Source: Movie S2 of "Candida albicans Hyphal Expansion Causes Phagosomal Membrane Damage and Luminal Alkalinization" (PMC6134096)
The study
The authors let mouse RAW 264.7 macrophages engulf the fungus Candida albicans and measure the pH and membrane integrity of the phagosomes that enclose it.

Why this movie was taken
It tests osmotic loading of phagosomes without hyphae. The fungus is the yeast-locked cph1Δ/efg1Δ mutant, which cannot form hyphae. One hour after phagocytosis, cells got 100 µM GPN, a membrane-permeant dipeptide cut by phagosomal cathepsin C into an impermeant product meant to draw water into the phagosome; controls got vehicle (HBSS). The yeast carry FITC-concanavalin A, a pH-sensitive label; the pseudocolour image most likely shows the 490/440 nm excitation ratio (higher ratio means higher pH; blue appears low, red high). Left to right: GPN pseudocolour, GPN transmitted light (DIC), control pseudocolour, control DIC. The figure legend gives one image per 15 s; no clock is printed. The control panels are black in the last frame, probably because that recording is shorter. Scale bar probably 5 µm (from the matching figure).

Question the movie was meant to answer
Do the size and pH of yeast-containing phagosomes change after GPN, compared with vehicle, and if so how and when?

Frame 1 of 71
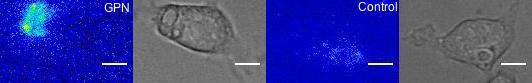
Each macrophage holds the yeast-locked *Candida* in a phagosome, a membrane sac that normally matures by fusing with lysosomes. Fusion delivers cathepsin C and other hydrolases, and V-ATPases pump in protons faster than they leak out, so the lumen acidifies as long as the membrane stays sealed. FITC on the yeast wall reports that lumen: its 490/440 nm ratio falls with acidity. Because this mutant cannot form hyphae, the fungus cannot stretch the membrane by elongating. GPN replaces that strain with an osmotic one: cathepsin C should trap its products inside, drawing in water and testing whether the membrane stretches, leaks protons or ruptures. GPN can also raise pH as a weak base, so a pH rise alone would not prove a leak.

At the start, both macrophages look intact. The treated cell holds an oval body, probably the yeast, at one end with a smaller rounded one beside it; the control holds one round yeast near its edge. Neither shows an obvious wide fluid space around the yeast, so the phagosomes are probably still close-fitting. The control signal is low and patchy and spreads beyond the visible yeast, so part of it may come from a second, out-of-focus yeast or from the macrophage itself. The treated cell's signal is higher, but this need not mean a less acidic phagosome: the label also glows past the cell edge, as brightness would, so the amount of label may contribute. Each phagosome is best compared with its own start.

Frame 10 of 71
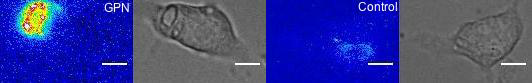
The phagosome of the treated macrophage abruptly loses acidity: FITC on the yeast fluctuates at a low level through frame 4, roughly doubles by frame 5 within about 15 s, peaks around frame 6 and stays high. GPN probably took hold just before the jump.

The yeast's outline stays nearly unchanged, with no clear fluid space opening around it, so pH rises without visible swelling. Such speed fits GPN or its products soaking up protons as weak bases; in HEK cells GPN raises lysosomal pH quickly without needing cathepsin C or rupturing the membrane (PMC6382017). A sudden proton leak that outruns the V-ATPase would also fit. A small rupture is possible too: concanavalin A stays bound to the yeast wall, so retained signal does not prove the membrane is sealed.

The control phagosome remains at a low ratio with only slight fluctuation, as expected if proton pumping continues. Its macrophage changes shape and the yeast slips out of focus, so its phagosome size cannot be judged here.

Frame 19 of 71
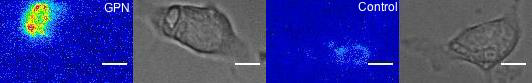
The treated phagosome stays much less acidic than at the start, but the rise has stopped and may be starting to reverse. FITC on the yeast holds a high ratio through about frame 15, then eases slightly by frame 19, mainly in the middle of the yeast. If real, this slow decline over a minute or so would fit V-ATPases regaining ground, either as the weak-base load of GPN is met by pumping or as a proton leak partly closes. A large, lasting rupture would more likely hold the lumen near cytosolic pH. The yeast also shifts slightly in focus, which could lower the signal, so recovery is not yet established.

No fluid space opens around the treated yeast, so any osmotic load has still not visibly swollen its phagosome.

The control phagosome keeps its low ratio, consistent with continued acidity. Its yeast returns to focus around frame 16 near the macrophage's edge, without an evident vacuole around it.

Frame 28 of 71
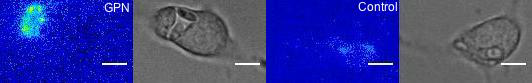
The treated phagosome recovers its acidity. FITC falls mainly between frames 19 and 22, under a minute, then fluctuates around the level it had before the first jump. The fall has begun by frame 21, before the focus jumps at frame 22, and the total label signal falls too, so defocus is unlikely to explain it. V-ATPases probably re-acidified the lumen once a leak closed or the weak-base load was cleared. In HEK cells the weak-base effect of GPN on lysosomal pH is sustained (PMC6382017), so a full reversal within about four minutes leans toward a leak that reseals; a persistent wide rupture fits poorly.

From frame 22, a pale angular region and a dark oval body become distinct beside the yeast, revealed at least partly by the focus shift. Once visible, the region widens: its far boundary moves away from the yeast between frames 25 and 28, to about 3 µm across if the scale bar is 5 µm. These are probably fluid-filled compartments beginning to swell under the osmotic load, although their membrane is not labelled and the yeast itself blurs, so I cannot tell whether they belong to its phagosome.

The control phagosome keeps its low ratio, consistent with sustained acidity, while rounded bodies near its cell edge come into clearer focus.

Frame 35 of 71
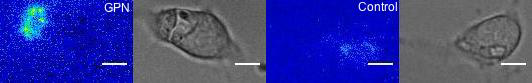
The treated phagosome stays acidic again: for about 1.75 minutes FITC holds the low level seen before the first jump, with only small fluctuations. The recovery therefore looks essentially complete, so V-ATPases once more outpace any remaining leak, as expected if the membrane has resealed. The label keeps its size and patchy outline, as expected for concanavalin A bound to a yeast wall that is not growing.

Beside the yeast, the pale angular region keeps enlarging: its far boundary moves away from the yeast, widening the space from about 3 to about 4 µm (scale bar taken as 5 µm) and starting to round out. A fluid-filled compartment drawing in water would behave this way, and the growth continues steadily rather than in a single focus jump. It now happens while the yeast's surroundings are acidic, so swelling and pH do not simply rise together. The neighbouring dark body looks smaller and more compact from frame 29; it may have turned, shrunk or moved partly out of focus. The macrophage keeps a defined outline, with no sign of lysis.

The control phagosome keeps its low, noisy ratio, and the rounded bodies near its cell edge change little in size, consistent with a stable, acidic compartment.

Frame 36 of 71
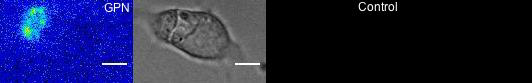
The treated phagosome stays acidic over this single 15 s step: FITC on the yeast holds the low level it had before the first jump, and the slightly higher patch at one end of the yeast is no larger than earlier frame-to-frame flicker. Proton pumping therefore still keeps ahead of any leak. The macrophage keeps a continuous outline, with no sign of lysis. The pale angular region beside the yeast loses some of its contrast and the dark body next to it looks rounder, but the whole cell's edge sharpens at the same moment, so a focus change explains this better than sudden shrinkage or swelling.

The control recording ends here, so its black panels say nothing about its phagosome. Vehicle alone produced no comparable pH rise through frame 35, about 8.5 minutes. From now on, the treated phagosome can be compared only with its own past, and any later slow change lacks a time-matched control.

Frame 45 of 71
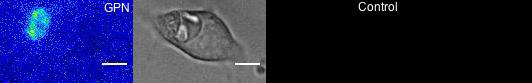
The compartment beside the yeast swells and rounds up while the yeast's own surroundings stay acidic. Its far boundary, angular a few minutes earlier, keeps moving outward into the macrophage and forms a smooth arc that stands out by frame 43 to 45, leaving a space about 4.5 µm across (scale bar taken as 5 µm). The far side of the macrophage hardly moves, so this is not simply drift of the whole cell. Water following trapped GPN products into a phagosome or lysosome would stretch it this way, and a rounded wall suggests it is under tension.

Within or against this space, an elongated pale body starts to show by frame 37 and is bright by frame 39, with a wedge-shaped one below it. Their sudden brightness coincides with a focus change, so it is weaker evidence of swelling than the steady outward movement of the boundary.

FITC stays on the yeast and holds its low, pre-jump level for another 2.25 minutes, so proton pumping still outpaces any leak despite the swelling. Because the label is bound to the wall, it cannot show whether the space is continuous with the yeast's phagosome. The macrophage tapers at its far end but remains intact, and no control runs alongside.

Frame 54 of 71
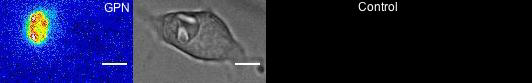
The yeast-containing phagosome abruptly loses acidity a second time, just as the compartment beside it reaches its largest size. FITC on the yeast keeps its low, baseline level through frame 47, roughly doubles by frame 48, within about 15 s, then stays high for the next 1.5 minutes, close to the height of the first rise. This fits a membrane rupture or large proton leak that lets the lumen approach cytosolic pH. A fresh weak-base effect is less expected this long after GPN, unless more reagent was added, and the ratio cannot separate these causes. The faint halo around the yeast grows in step with the label, so it is glare rather than escaped probe.

The rounded space beside the yeast is about 4.5 µm across at frames 47 to 48 (scale bar taken as 5 µm), then its far wall begins to draw back, to about 4 µm by frame 54. Stretch, sudden loss of acidity and then slow shrinkage are the order expected if an overfilled compartment breaches and loses fluid. The link is inferred, because no membrane marker shows that this space and the yeast share one phagosome. The granular region over the yeast smooths between frames 48 and 51 as the macrophage's pointed end blunts, so local movement or focus may contribute. The macrophage itself stays intact.

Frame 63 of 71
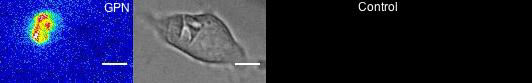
The compartment beside the yeast shrinks while the yeast's phagosome stays less acidic. The far wall of the space keeps drawing back toward the yeast, from about 4 µm away at frame 54 to about 3.7 µm by frame 61 (scale bar taken as 5 µm), and by frame 63 the rounded boundary has become straight and angular. Loss of fluid through a breach would let a stretched sac go slack and fold like this. The retreat over the first two minutes is gradual; the last, sharper change coincides with a focus and brightness shift, so its size is less certain. From frame 57 the elongated refractile body shortens, the wedge becomes forked and a thin pale seam joins them, which could be part of the same folding or a rotation.

FITC holds a high ratio for another 2.25 minutes with only patchy flicker and no sign of renewed acidification. V-ATPases are therefore not visibly regaining ground, as expected if a rupture or large proton leak persists. The first pH rise also lasted about 3.5 minutes before reversing, however, so roughly 3.75 minutes at this second plateau does not yet establish permanent failure. The yeast's labelled outline tilts toward the refractile bodies without clear enlargement. The macrophage keeps a continuous outline, so any leak is probably confined to internal membranes.

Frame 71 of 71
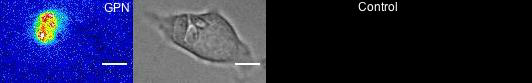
The yeast's phagosome ends the movie still far less acidic than it began. FITC on the yeast holds its high ratio, with only bright patches flickering, so this second plateau has now lasted about 5.75 minutes without visible re-acidification. That outlasts the first plateau of about 3.5 minutes and strengthens the case for a lasting rupture or large proton leak that V-ATPases cannot overcome, although pump failure or persistent buffering could look the same.

The space beside the yeast does not refill: the forked refractile body and its smaller neighbour persist without clear expansion, and no rounded boundary returns, as expected if the compartment no longer holds an osmotic load. The macrophage's edge sharpens into a small peak nearby, but its outline stays continuous, so the cell has not lysed.

Overall, this phagosome's pH rises twice, each time within about 15 s: the first rise reverses fully to the starting level, the second does not reverse. Between them the compartment beside the yeast swells, and after the second rise it shrinks. Vehicle causes no comparable pH rise through frame 35, but the second rise has no time-matched control.

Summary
A mature phagosome holds *Candida* in an acidic lumen as long as V-ATPases pump protons faster than they leak out. GPN should load that lumen osmotically once cathepsin C cleaves it, but it can also neutralise acid as a weak base. In the treated phagosome, FITC on the yeast fluctuates at a low level for the first 45 s, roughly doubles by 1 min (frame 5), eases slowly, then drops back to its starting level by 5.25 min (frame 22). It stays there for more than six minutes, so the lumen re-acidified and the membrane had probably resealed or the base load cleared. Meanwhile a pale space beside the yeast swells: from about 3 µm across at 6 to 7 min to about 4.5 µm at 11.5 min, changing from angular to rounded. Between 11.5 and 11.75 min (frames 47–48), at its greatest size, the pH jumps again within 15 s and stays high to 17.5 min, while the space shrinks and turns angular by 15.5 min. This order suggests stretch followed by a lasting leak or rupture. The control phagosome keeps a low ratio through 8.5 min. The treated macrophage never visibly lyses.

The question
The movie answers largely for pH and partly for size. The treated phagosome alkalinises abruptly at frame 5, recovers fully by frame 22, then alkalinises again at frame 48 and does not recover, while vehicle causes no comparable rise through frame 35. The second rise has no time-matched control. Absolute pH cannot be read, and levels should not be compared between the two cells, because the displayed signal glows past the cell edge and may depend partly on label amount. For size, a compartment beside the yeast enlarges before the second rise and shrinks after it; its wall moves steadily through several focus shifts, so the change is probably real. The first rise comes without visible swelling. The phagosome membrane is unlabelled, so I cannot prove that this compartment is the yeast's own phagosome. One cell per condition cannot show how general the response is.

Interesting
1. The pH rises twice, but only the first rise reverses. The first could be weak-base buffering or a small leak that reseals. In HEK cells GPN raises lysosomal pH in a sustained way without cathepsin C or rupture (PMC6382017), so the full reversal here leans toward resealing. I am confident of the two rises and the return to baseline but not of their causes. Repeating this with a cathepsin C inhibitor, a non-cleavable weak base, bafilomycin and a galectin-3 damage reporter would separate them.

2. The compartment beside the yeast swells for about five minutes, is largest at the second pH jump, and then goes slack. A sac that fills, breaches and loses fluid would do this. I am moderately confident of the size change and less so of the shared membrane, because rotation and focus also contribute. Z-stacks with a phagosome membrane marker (LAMP1) and a soluble lumen dye would show whether this space belongs to the phagosome and when it leaks.

3. The macrophage keeps a continuous outline after the second pH jump, so damage may stay confined to internal membranes. I am moderately sure there is no lysis by 17.5 min, but later death is untested. Propidium iodide and longer imaging, with ESCRT and galectin reporters, could test survival and repair.

